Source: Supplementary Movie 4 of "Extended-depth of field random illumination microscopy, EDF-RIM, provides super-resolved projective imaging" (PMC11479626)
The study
The authors combine random speckled illumination with detection that collects a thicker slice of the sample in a single image, and try it on cells and tissues.

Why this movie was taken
It is a live example of the phase-mask version of the microscope, in which a stair-step mask lengthens the axial point spread function from 0.65 to 1.6 µm. It shows Myosin-II at the basal surface of follicle cells in a Drosophila egg chamber (stage 9 to 10A), dissected, kept in culture medium and slightly flattened on the coverslip. No other treatment is stated. Grey level is Myosin-II fluorescence; the paper describes the labelled myosin as mini-filaments. The caption says Myosin-II:GFP, but the methods describe a Cherry-tagged regulatory light chain (sqh:Cherry), so the tag is unsure. Single panel, each frame a projection in depth. 29 frames; the clock runs from 00:00 to 09:20, read as min:s (units not printed), so about 20 s per frame. Scale bar 5 µm.

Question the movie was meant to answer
How do the Myosin-II structures at the basal surface behave over several minutes?

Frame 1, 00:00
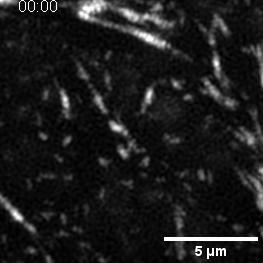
The basal surface of a follicle cell is a contractile sheet pressed against the basement membrane that encloses the egg chamber. Myosin-II assembles there into bipolar mini-filaments, each roughly 0.3 µm long, which pull on actin stress fibres anchored to the matrix through integrin adhesions. Work on stage 9 to 10 chambers shows that Rho1 and ROCK activate this myosin in pulses lasting several minutes. The resulting tension runs around the chamber's circumference and helps it elongate along the anterior-posterior axis. Nine minutes could therefore cover about one pulse, and the movie asks how the mini-filament assemblies form, move and disperse.

At the start, myosin is unevenly loaded across a field about 14 µm wide, probably one cell's basal face with parts of its neighbours. Dense bundles several micrometres long lie toward the periphery, while the middle holds only isolated puncta and rods about 1 µm long, each probably several mini-filaments. Some rods line up end to end with gaps between them, as expected if myosin occupies only stretches of an actin cable that is itself unlabelled. The sparse middle may be in a low-myosin phase, but a single frame cannot separate that from a persistently poor region, and without a membrane marker cell borders are inferred.

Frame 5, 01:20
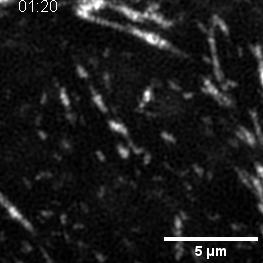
Myosin is turning over locally on a framework that barely moves. The long peripheral bundles and the row of rods in the cell's middle keep their positions and spacing over 80 s, so their actin cables are probably still anchored and under roughly balanced load, with little net shortening.

Individual assemblies do change. The steep bundle near the upper right loses its dense central patch over about a minute and becomes a thinner, more even strand, while a short side branch appears at its lower end. The neighbouring oblique bundle thins at its lower end but stays dense at the other. The rod left of the middle row sheds myosin from its lower part and shortens from about 1.7 to 1.1 µm. Mini-filaments have probably dissociated at these places, or slid along the cable; intensity alone cannot separate the two. Bleaching is unlikely to explain such selective loss, since nearby bundles stay bright.

Among the isolated assemblies, a loose cluster to the right of the row compacts into one rod, while several other puncta fade. No coordinated rise in myosin is visible, so the sparse middle shows no sign of entering a pulse yet.

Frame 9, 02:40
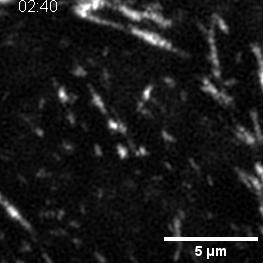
Myosin is now being redistributed within single assemblies, while the array as a whole stays put and carries no more myosin than before. In the cell's middle row, the central rod starts almost evenly loaded and steadily concentrates into a dense spot at one end as its other end dims. The strand linking it to the next assembly thins, and the two puncta beyond draw together into one compact cluster. The outer punctum ends up about 0.4 to 0.5 µm closer, but more than half of that comes in one 20 s step, when it stretches toward its partner before losing its trailing end. New loading at the near side with loss at the far side therefore fits better than steady sliding, although a brief pull remains possible.

The rods on both sides of the row also condense. The left one goes on shortening toward its upper end, to about 0.9 µm, and the right one loses its lower tail while its body stays dense. The row's uppermost rod instead fades into a loose patch. Condensation and dispersal thus coexist within a few micrometres, arguing for local control of filament assembly or cable tension rather than a cell-wide pulse. The long peripheral bundles keep their positions, so their anchors probably still hold, but one short stretch of the longest bundle has lost much of its myosin.

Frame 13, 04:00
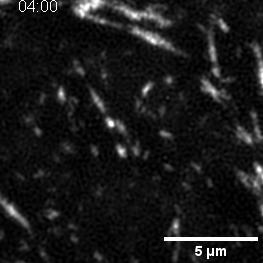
Neighbouring myosin assemblies are exchanging between condensed and dispersed states, and some of the changes seen earlier now reverse. In the middle row, the central dense spot tightens and a gap opens between it and its dimmer tail over the last 40 s, while the rod above becomes smoother and nearly meets the spot. Myosin has probably been lost from the link or pulled to either side. The compact cluster farther along the row splits back into two weaker puncta, so its earlier contraction was not lasting.

The condensed rod right of the row moves along its own line, away from the faint remains of its tail. It travels about 0.15 µm more than the small shift shared by the whole field, as if it were sliding, or losing myosin behind and gaining it ahead. The row's uppermost loose patch reorganises into a short rod aligned with the row, as if mini-filaments were reloading onto a surviving actin cable. Several faint puncta near the lower-left bundle gather into one cluster, while that bundle's own dense patch becomes more even. The oblique bundle in the upper right keeps losing myosin from its lower end.

The long bundles keep their positions, and total myosin shows no rise. Four minutes in, the local remodelling has not become a cell-wide pulse.

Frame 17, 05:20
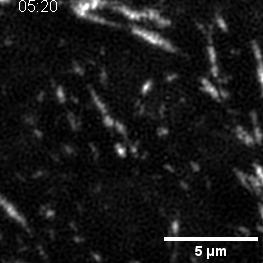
The middle row is relaxing from a concentrated state into a more evenly loaded one. Its dense central spot dims and broadens in steps over the 80 s, while the rod above reaches down to join it, so the two now form one beaded strand about 2 µm long. The spot's centre shifts only about 0.15 µm, and the cluster below does not move. Mini-filaments have therefore probably dissociated from the spot or spread along a cable that stays anchored. A thin link toward the next puncta appears, then weakens again by the end, suggesting that sparse mini-filaments briefly occupy actin already there.

Other assemblies go different ways. A round punctum right of the row stretches into a short rod, while the row's uppermost rod loosens again. The steep upper-right bundle loses myosin from its upper half but keeps a dense lower segment.

The long bundles stay in place and several tips dim slightly; some bleaching could contribute. Local turnover continues, still without a coordinated pulse.

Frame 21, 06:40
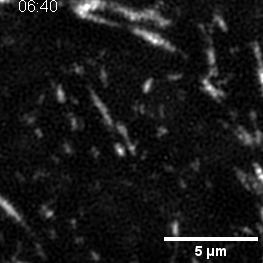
Myosin is spreading along existing tracks and bridging neighbouring assemblies, so the middle row continues to relax rather than reconcentrate. Its former dense spot dissolves by about 06:20, leaving a smooth, evenly loaded rod. The link toward the right-hand punctum, which had appeared and weakened before, refills early and persists, so the lower segment and that punctum now form one strand. A narrow gap separates this strand from the rod above. Because the refilling follows the old line, mini-filaments are probably reloading onto surviving actin, although short-range sliding along it is also possible.

In the upper right, the foot of the steep bundle joins the oblique bundle over about 40 s, making an angled junction. Myosin there may be cross-linking or pulling on two actin cables, but without an actin label a mechanical connection is unproven.

A dim punctum near the middle thins into a short rod, while the cluster at the right margin becomes looser. The long bundles hold their positions, and still no coordinated pulse appears.

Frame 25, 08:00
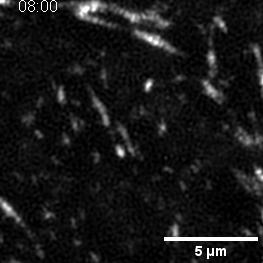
Some of the myosin bridges formed earlier are now coming apart while another holds, so neighbouring connections differ in how long they last. In the middle row, the upper rod's lower end shifts sideways by about 0.2 µm, gradually over the 80 s, and the gap to the strand below widens. Part of that displacement is a shift of just under 0.1 µm shared by the whole field, so any pivoting of the rod is slight. The strand loses its denser head, where mini-filaments have probably dissociated, but its lower link to the right-hand punctum stays loaded. The two segments now look offset, so they may lie on neighbouring actin cables rather than the single cable suggested earlier.

In the upper right, the foot of the steep bundle thins and its bridge to the oblique bundle fades back, so the angled junction was not a lasting cross-link. Myosin in the steep bundle meanwhile condenses above the foot into a denser core, mostly by 07:20. Loss from the foot and gain in the core could be one redistribution along the cable, or separate unloading and loading.

The short rod right of the row compacts into a denser punctum, while a faint rod beside it fades: condensation and loss still coexist.

The long bundles remain in place, and after eight minutes there is no coordinated rise in myosin.

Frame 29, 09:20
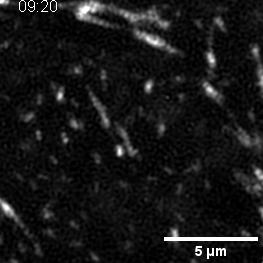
Myosin goes on condensing in the steep upper-right bundle while its supporting line stays in place. The bundle's dense core brightens further as its lower tail fades, mostly after 08:20. The core shifts by only about 0.1 µm, so mini-filaments have probably left the tail or joined the core, with little cable shortening. The neighbouring oblique bundle also becomes slightly denser in its upper part. Left of the middle row, a short rod brightens sharply in the final frame, too late to tell whether that lasts.

The middle row keeps its offset gap, and its lower strand gains a small dense foot where it meets the right-hand punctum, so this bridge has now held for more than two minutes. The lower-left bundle's faint tail fills in toward the next punctum, probably by myosin loading onto existing actin.

The compact punctum right of the row persists, so condensed states can outlast 80 s. Over 9 min 20 s, myosin remodels locally on a largely stationary array. No coordinated pulse appears, although published basal pulses in wild-type cells recur about every 6.6 min (PMC4759631). This patch was therefore quiet for longer than one usual cycle, but pulses elsewhere in the tissue cannot be excluded.

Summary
Myosin-II mini-filaments at the basal surface of follicle cells pull on actin cables anchored to the basement membrane. Work on similar stages links pulses of this myosin to circumferential tension that helps elongate the egg chamber. Here, the array stayed largely in place for 9 min 20 s while the myosin along it was repeatedly redistributed.

At 00:00, dense bundles lay toward the periphery and short rods and puncta in the middle. By 02:40, the middle row's central rod had concentrated into a dense spot, and the rods on either side had shed their tails. By 05:20 that spot was broadening and joining the rod above; by 06:40 it had become an even rod, and the strand below had reached the next punctum, a link that held to the end. An angled junction between the steep and oblique bundles was present at 06:40 and had faded back by 08:00. Meanwhile the steep bundle began to condense, and by 09:20 it had one dense core. Filament exchange, short-range sliding or both probably drove these changes. No coordinated rise in myosin appeared: total signal fell smoothly by about a fifth, as bleaching would do, though slow net loss is also possible.

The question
The movie answers it partly. Basal myosin assemblies keep roughly their positions and lines but change length, density and connections within one to a few minutes. Condensation and dispersal occur side by side. The clearest evidence is the middle row at 00:00, 02:40, 05:20 and 06:40, and the steep and oblique bundles at 06:40 and 09:20. The whole field, peripheral bundles included, shifts by 0.2 to 0.3 µm by about 06:20 and then partly returns, so drift or tissue movement limits the reading of small displacements.

Published basal pulses recur about every 6.6 min and change myosin by about 65% (PMC4759631). With the overall decline removed, regions 5 to 7 µm wide vary here by 10% or less, whereas similar regions in the study's companion follicle-cell movie typically swing by 20 to 30% and some by more than 60%. This patch was therefore quiet, not merely sampled too briefly for one usual cycle.

The movie cannot separate filament turnover from sliding, show force or actin, or resolve exchange faster than 20 s. One small field in one chamber also cannot exclude pulses elsewhere or on a longer cycle.

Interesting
1. The longest peripheral bundle loses myosin from one short stretch. It is continuous at 00:00, clearly thinned at 02:40, and close to background at 09:20. The cable may have broken there, or actin may persist without myosin. I am confident of the gap, not its cause. Imaging actin with myosin, then laser-cutting across the gap, would test continuity and tension.

2. The compact punctum beside the middle row's lower end survives in every frame. It gains myosin by 02:40 and then stays dense while its neighbours rearrange and the field dims. It may sit at an adhesion or an actin node. Its persistence is clear; the anchoring is a guess. Co-imaging talin or paxillin and photobleaching the punctum would test anchoring and turnover.

3. Some assemblies condense and do not re-extend, unlike the reversible middle row. The rod right of the row loses its tail by 02:40, and its dense body then moves about 0.4 µm along its own line by 07:20, beyond the shared shift. A strand near the scale bar, roughly 3 µm long at first, has a dense part under 1 µm by 05:20, and its faint tail is gone by 08:00. Mini-filaments may have been lost from the ends, gathered inward or slid. Confidence is good for the rod and moderate for the strand, because the bar hides part of it. Tracking sparsely labelled myosin would distinguish these.

